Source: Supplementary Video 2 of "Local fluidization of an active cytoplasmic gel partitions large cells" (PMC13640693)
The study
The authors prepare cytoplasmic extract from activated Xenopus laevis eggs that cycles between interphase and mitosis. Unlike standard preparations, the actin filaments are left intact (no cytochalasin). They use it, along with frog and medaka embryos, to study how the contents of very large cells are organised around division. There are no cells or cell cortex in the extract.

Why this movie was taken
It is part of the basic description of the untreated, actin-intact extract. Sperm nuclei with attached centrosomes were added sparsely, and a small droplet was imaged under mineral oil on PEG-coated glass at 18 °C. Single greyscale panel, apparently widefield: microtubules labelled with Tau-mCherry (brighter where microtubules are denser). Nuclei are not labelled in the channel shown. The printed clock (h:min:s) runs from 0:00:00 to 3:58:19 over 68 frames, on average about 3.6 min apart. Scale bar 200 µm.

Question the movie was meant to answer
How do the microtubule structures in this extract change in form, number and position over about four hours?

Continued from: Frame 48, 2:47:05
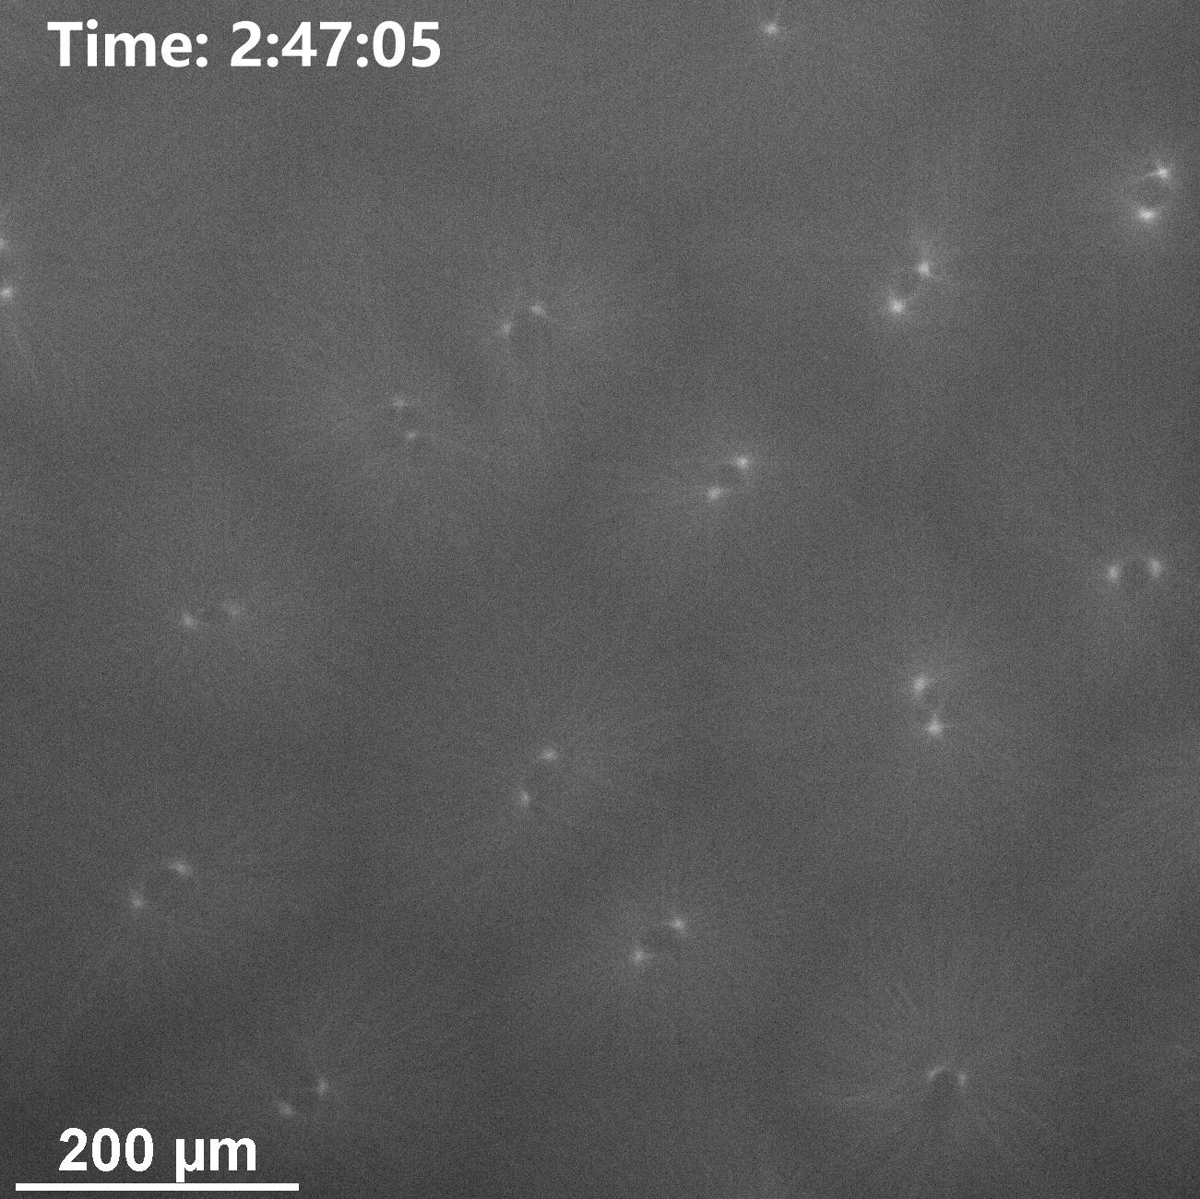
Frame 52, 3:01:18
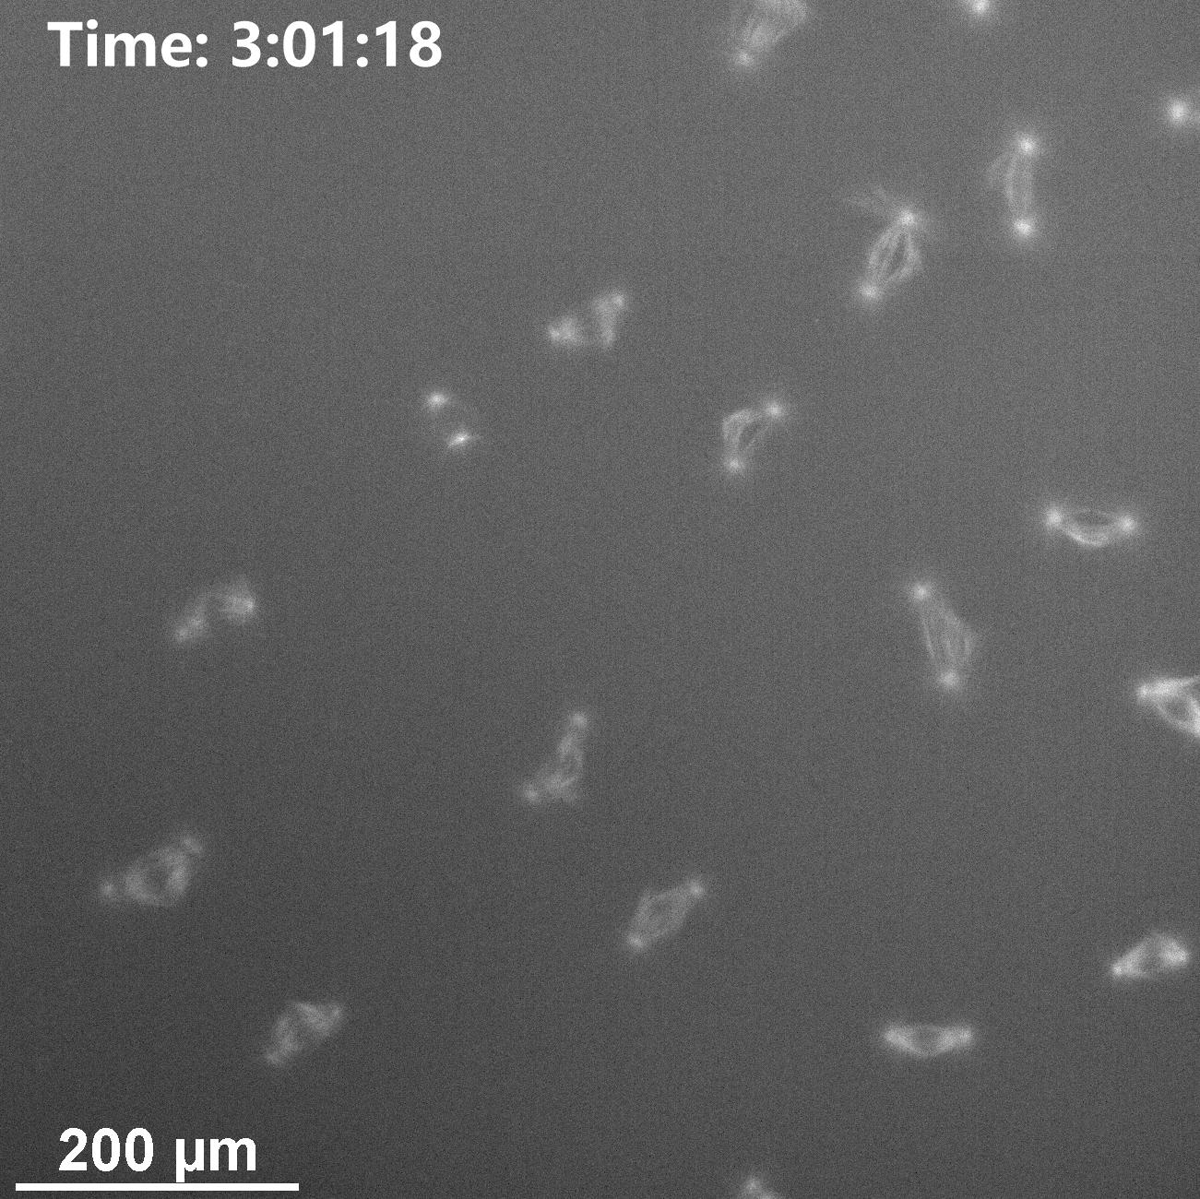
The extract completes entry into its fourth mitosis, clearing asters first around the upper-right centres. The last aster belongs to the upper daughter of the third mitosis's delayed centre, which stays in view throughout; it is faint at 2:54:11 and gone by 2:57:45, leaving by 3:01:18 only two small asters about 31 µm apart. Its sister and its neighbours on both sides clear earlier, so a simple wave cannot explain that delay. This is the third successive mitosis in which one centre of this line runs behind, by roughly 3.5–7 min, so the lateness is probably inherited, either with the nucleus and centrosomes or with cytoplasm carried along with them.

Elsewhere microtubules invade the former nuclear spaces, forming spindles about 47–67 µm between poles. Length has largely levelled off since the third mitosis, although each spindle carries about a third less Tau-mCherry. Many bow sideways. The lower-right spindle curves toward the side where its nucleus lay, suggesting that off-axis chromatin bends spindles. The right-hand one goes from U to V to hollow lens as its poles spread from about 40 to 52 µm, so some bending relaxes during assembly.

Centres converge toward the upper middle, from the right by up to 90 µm and from the upper left by 30–40 µm. This fourth mitotic inward drift supports cell-cycle-regulated contraction, with actin still unseen.

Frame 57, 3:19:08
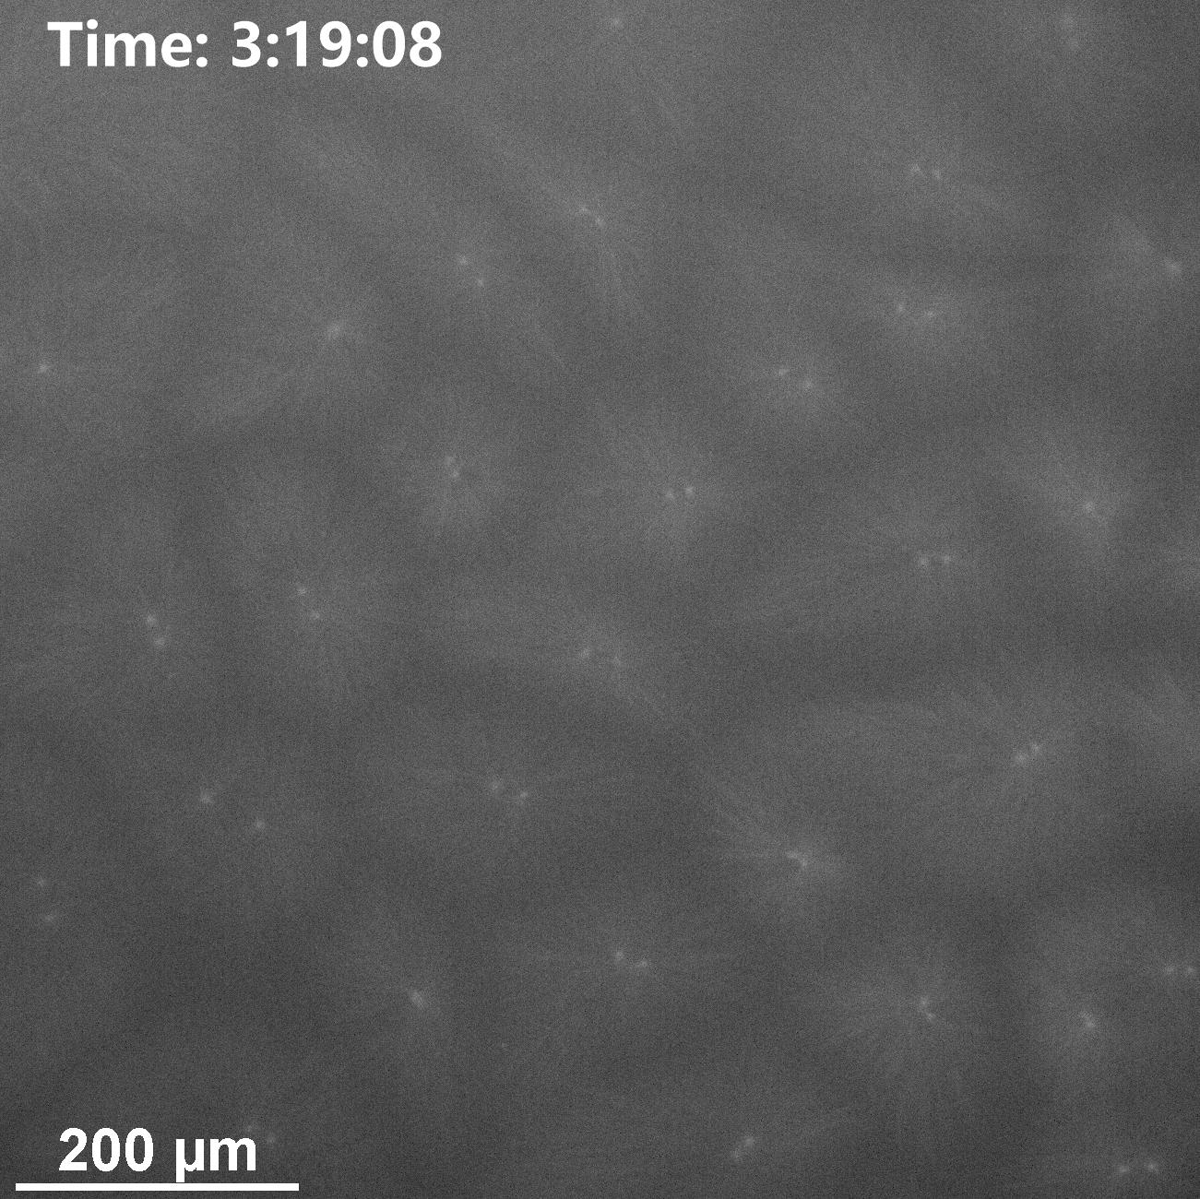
The extract leaves its fourth mitosis and re-enters interphase, again in its order of entry. Asters sprout first at the upper-right centres by 3:04:51, 53 min after the third exit began, so the oscillator still holds its pace. By 3:08:24 these asters already meet at microtubule-poor seams, while the far-left and lower-left centres remain spindles. Those catch up by 3:11:59, probably as the fall in Cdk1 activity spreads across.

The strongly bowed right-hand spindle still splits its midzone into two bundles, so curvature does not block separation. The delayed upper-left centre assembles a bent spindle late, then makes two small asters that end about 125 µm apart, one with a resolved centrosome pair. This again fits a clock that does not wait.

One lower-left pole splits into foci about 30 µm apart before its asters grow, reaching 43 µm, so some centrosomes separate early.

About 30 asters now tile the field, with sister poles typically 140–150 µm apart. Their contrast fades and seams broaden, as earlier. Outward drift is modest so far, about 10–25 µm in the last interval.

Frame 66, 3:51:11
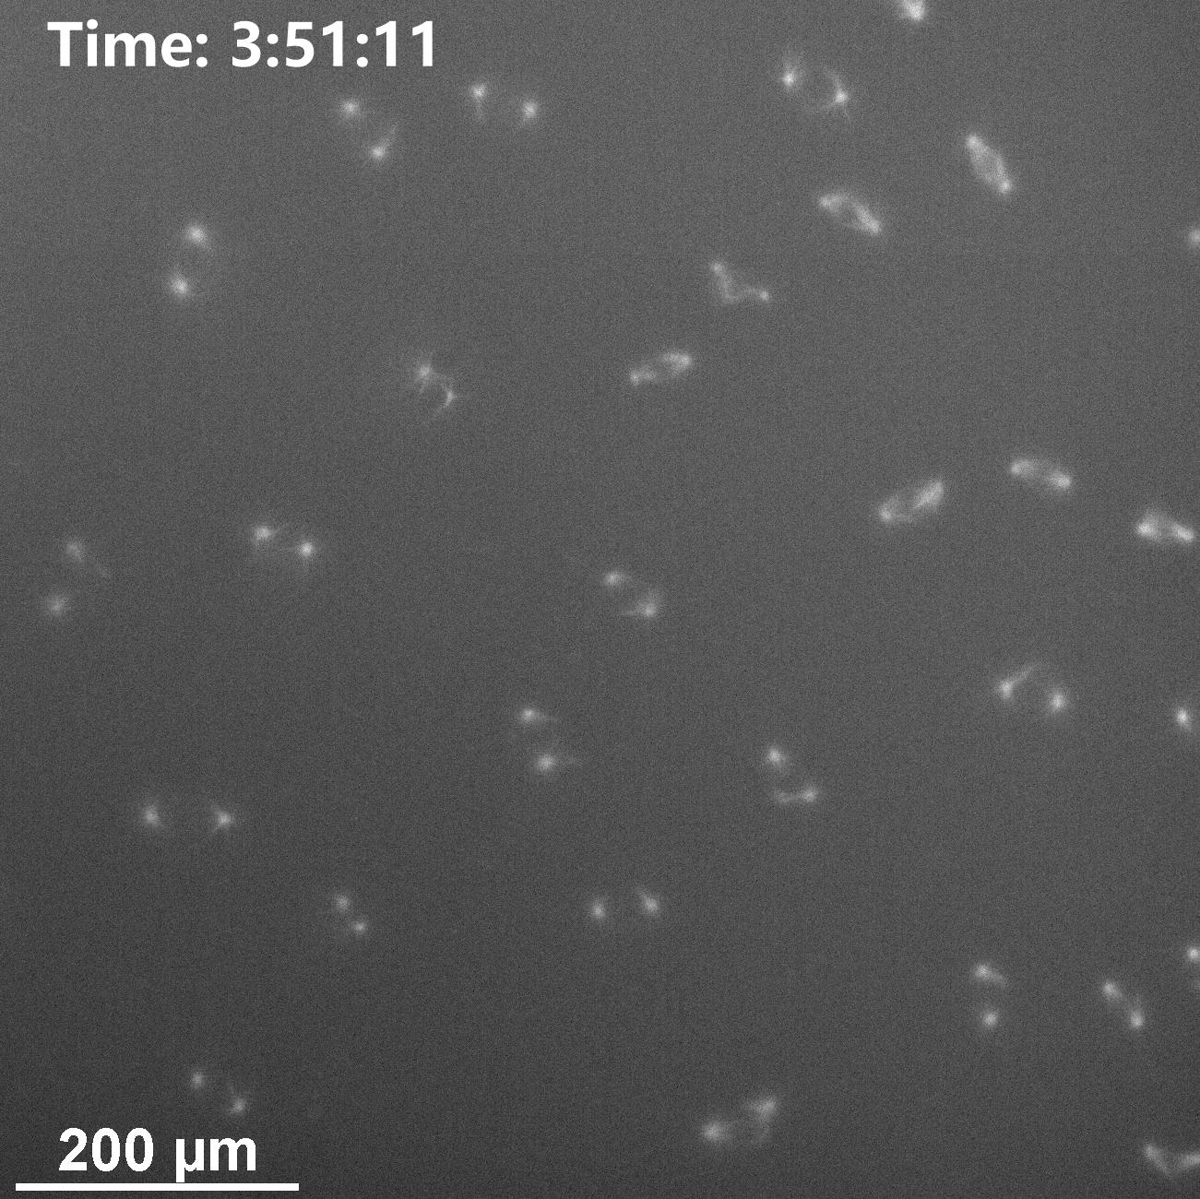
The extract completes its fourth interphase and enters a fifth mitosis. Nucleus-like spaces sharpen between centrosome pairs, and formerly unresolved pairs separate, so duplication kept pace. By 3:47:37 long asters persist mainly in an upper-left patch. By 3:51:11 they are gone, about 53 min after the previous clearing, so the clock still holds.

The three late asters in that patch surround both daughters of the fourth mitosis's laggard and one daughter of its sister; the family's fourth member, at the far left, had bright poles by 3:44:01. Lateness has therefore stayed in one family for four mitoses. These centres are also neighbours, so a slow piece of cytoplasm travelling with them could explain it as well as a defect in nuclei or centrosomes. One of them lags most, its asters 25 µm apart and curved microtubules partly outlining the space between them.

Upper-right centres lead, forming hollow or bent spindles about 38–45 µm long that are still assembling, while most left and lower centres remain separated polar asters.

Interphase spreading carries upper-left centres about 100–115 µm outward. Around mitotic entry some central centres shift right by up to 40 µm, but far-left ones stay put or creep outward. This lack of field-wide convergence weakens the simple cycle-linked contraction idea; actomyosin may be weakening or contracting locally.

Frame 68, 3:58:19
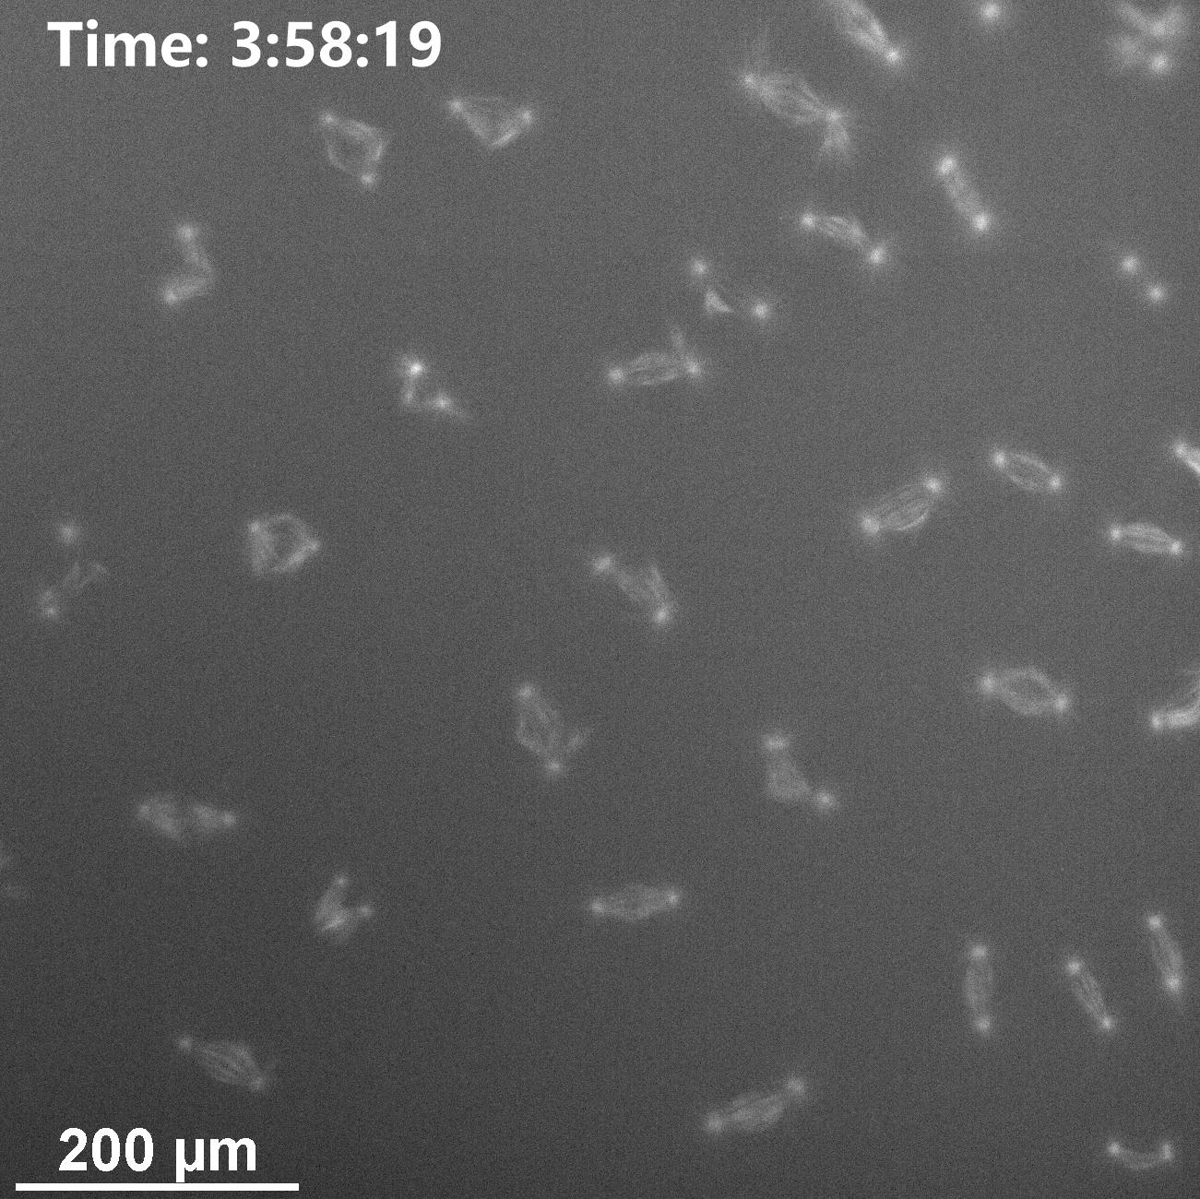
The extract assembles its fifth set of spindles. The scattered polar asters at left and lower centres grow microtubules into the former nuclear spaces, forming lenses, diamonds or V shapes by 3:54:45. Upper-right spindles fill with aligned bundles. Most clear spindles reach about 43–64 µm between poles, much like the fourth set, so length has levelled off. Each carries somewhat less Tau-mCherry than in the fourth mitosis, roughly 20%, which could reflect a shared microtubule supply, unfinished assembly or bleaching.

Coupling of poles to the spindle body sometimes fails. One V-shaped spindle's poles spread from 40 to 52 µm, leaving a microtubule wedge largely detached to one side, probably around off-axis chromatin. Another pair of asters carries no visible spindle. The upper-left laggard builds only a bent V.

Soft halos around upper-right poles may be the first aster growth. Exit would be due now on the 53 min rhythm, but no large asters form before the movie ends.

Right-hand centres drift about 10–35 µm inward while left ones barely move, supporting local rather than field-wide contraction, with actin unseen.

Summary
Without cells or a cortex, the extract runs a Cdk1 oscillator that repeatedly rebuilds its microtubule cytoskeleton. In interphase, probably at low Cdk1 activity, centrosomes grow asters that meet at microtubule-poor seams and divide the cytoplasm into compartments. At mitotic entry these asters disappear and shorter microtubules assemble spindles around probable chromatin. At exit, the poles grow new asters and sister centres move apart, by dynein pulling (probably) and bulk flow. Their centrosomes have already begun to split, preparing two daughter spindles.

The movie opens in interphase. Spindle-stage fields, cleared of long asters, are complete by about 0:18, 1:11, 2:04, 2:58 and 3:51, giving a steady period near 53 min. Asters return around 0:21–0:25, 1:18–1:25, 2:11–2:15 and 3:05–3:12. Dark, nucleus-like bodies re-form between centrosome pairs each interphase. Mitosis starts at some centres before others, and exit largely keeps that order. The movie ends in the fifth mitosis, before clear aster regrowth.

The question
The movie answers this clearly for form and number, and partly for position. Large asters alternate with spindles through four full mitoses and into a fifth (0:31:58, 1:25:20 and 2:22:10 against 3:58:19). Three complete centres and one at the edge at 0:00:00 become roughly thirty at 3:58:19, by repeated division, though centres also cross the field's edges. Nearest-neighbour spacing falls from about 300 to about 115 µm. Sister centres separate to over 200 µm in the first interphase and about 140–150 µm in the fourth. Daughters often turn 90°, and whole asters drift. Actin and DNA are unseen and this movie has no actin-inhibited comparison, so the cause of drift and the fidelity of segregation remain open.

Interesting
1. Late-stage spindles shorten from about 83 µm between poles to 65–77, then 53–62, and level off at 47–67 and 43–64 µm, with no shrinking cell around them. Tau-mCherry per spindle drops by roughly half between the first two mitoses (at least; the first is saturated), then by about 40%, a third and a fifth, as spindles multiply. Spindles may be sharing limiting components, or asters may restrict local supply. I am moderately sure of the trend, because stages differ and bleaching may contribute. Vary sperm density and add tubulin or TPX2, with a DNA label.

2. Lateness runs in one family. A centre delayed in the second mitosis has a delayed daughter in the third and a delayed granddaughter in the fourth, and in the fifth three of four descendants of the third-mitosis laggard clear last. I am fairly sure of the tracing, but a defect in nuclei or centrosomes and a slow patch of cytoplasm moving with them fit equally. Late centres grow asters soon after assembling a spindle, or from a bent one, so the clock probably does not wait, as in early frog embryos, where microtubule drugs do not delay the cycle (PMC7290841). Image DNA and a Cdk1 sensor, and add nocodazole.

3. Asters drift inward around mitosis and outward in interphase, in early cycles most clearly, with specks sometimes moving too. In other actin-intact interphase extract, asters carry the cytoplasm with them, and blocking dynein or fragmenting actin each only partly stops aster separation (PMC7759381). Cell-cycle-regulated actomyosin is therefore plausible, but my confidence is low to moderate, since the fifth entry lacked field-wide convergence. Image actin and beads, with cytochalasin or myosin inhibition.

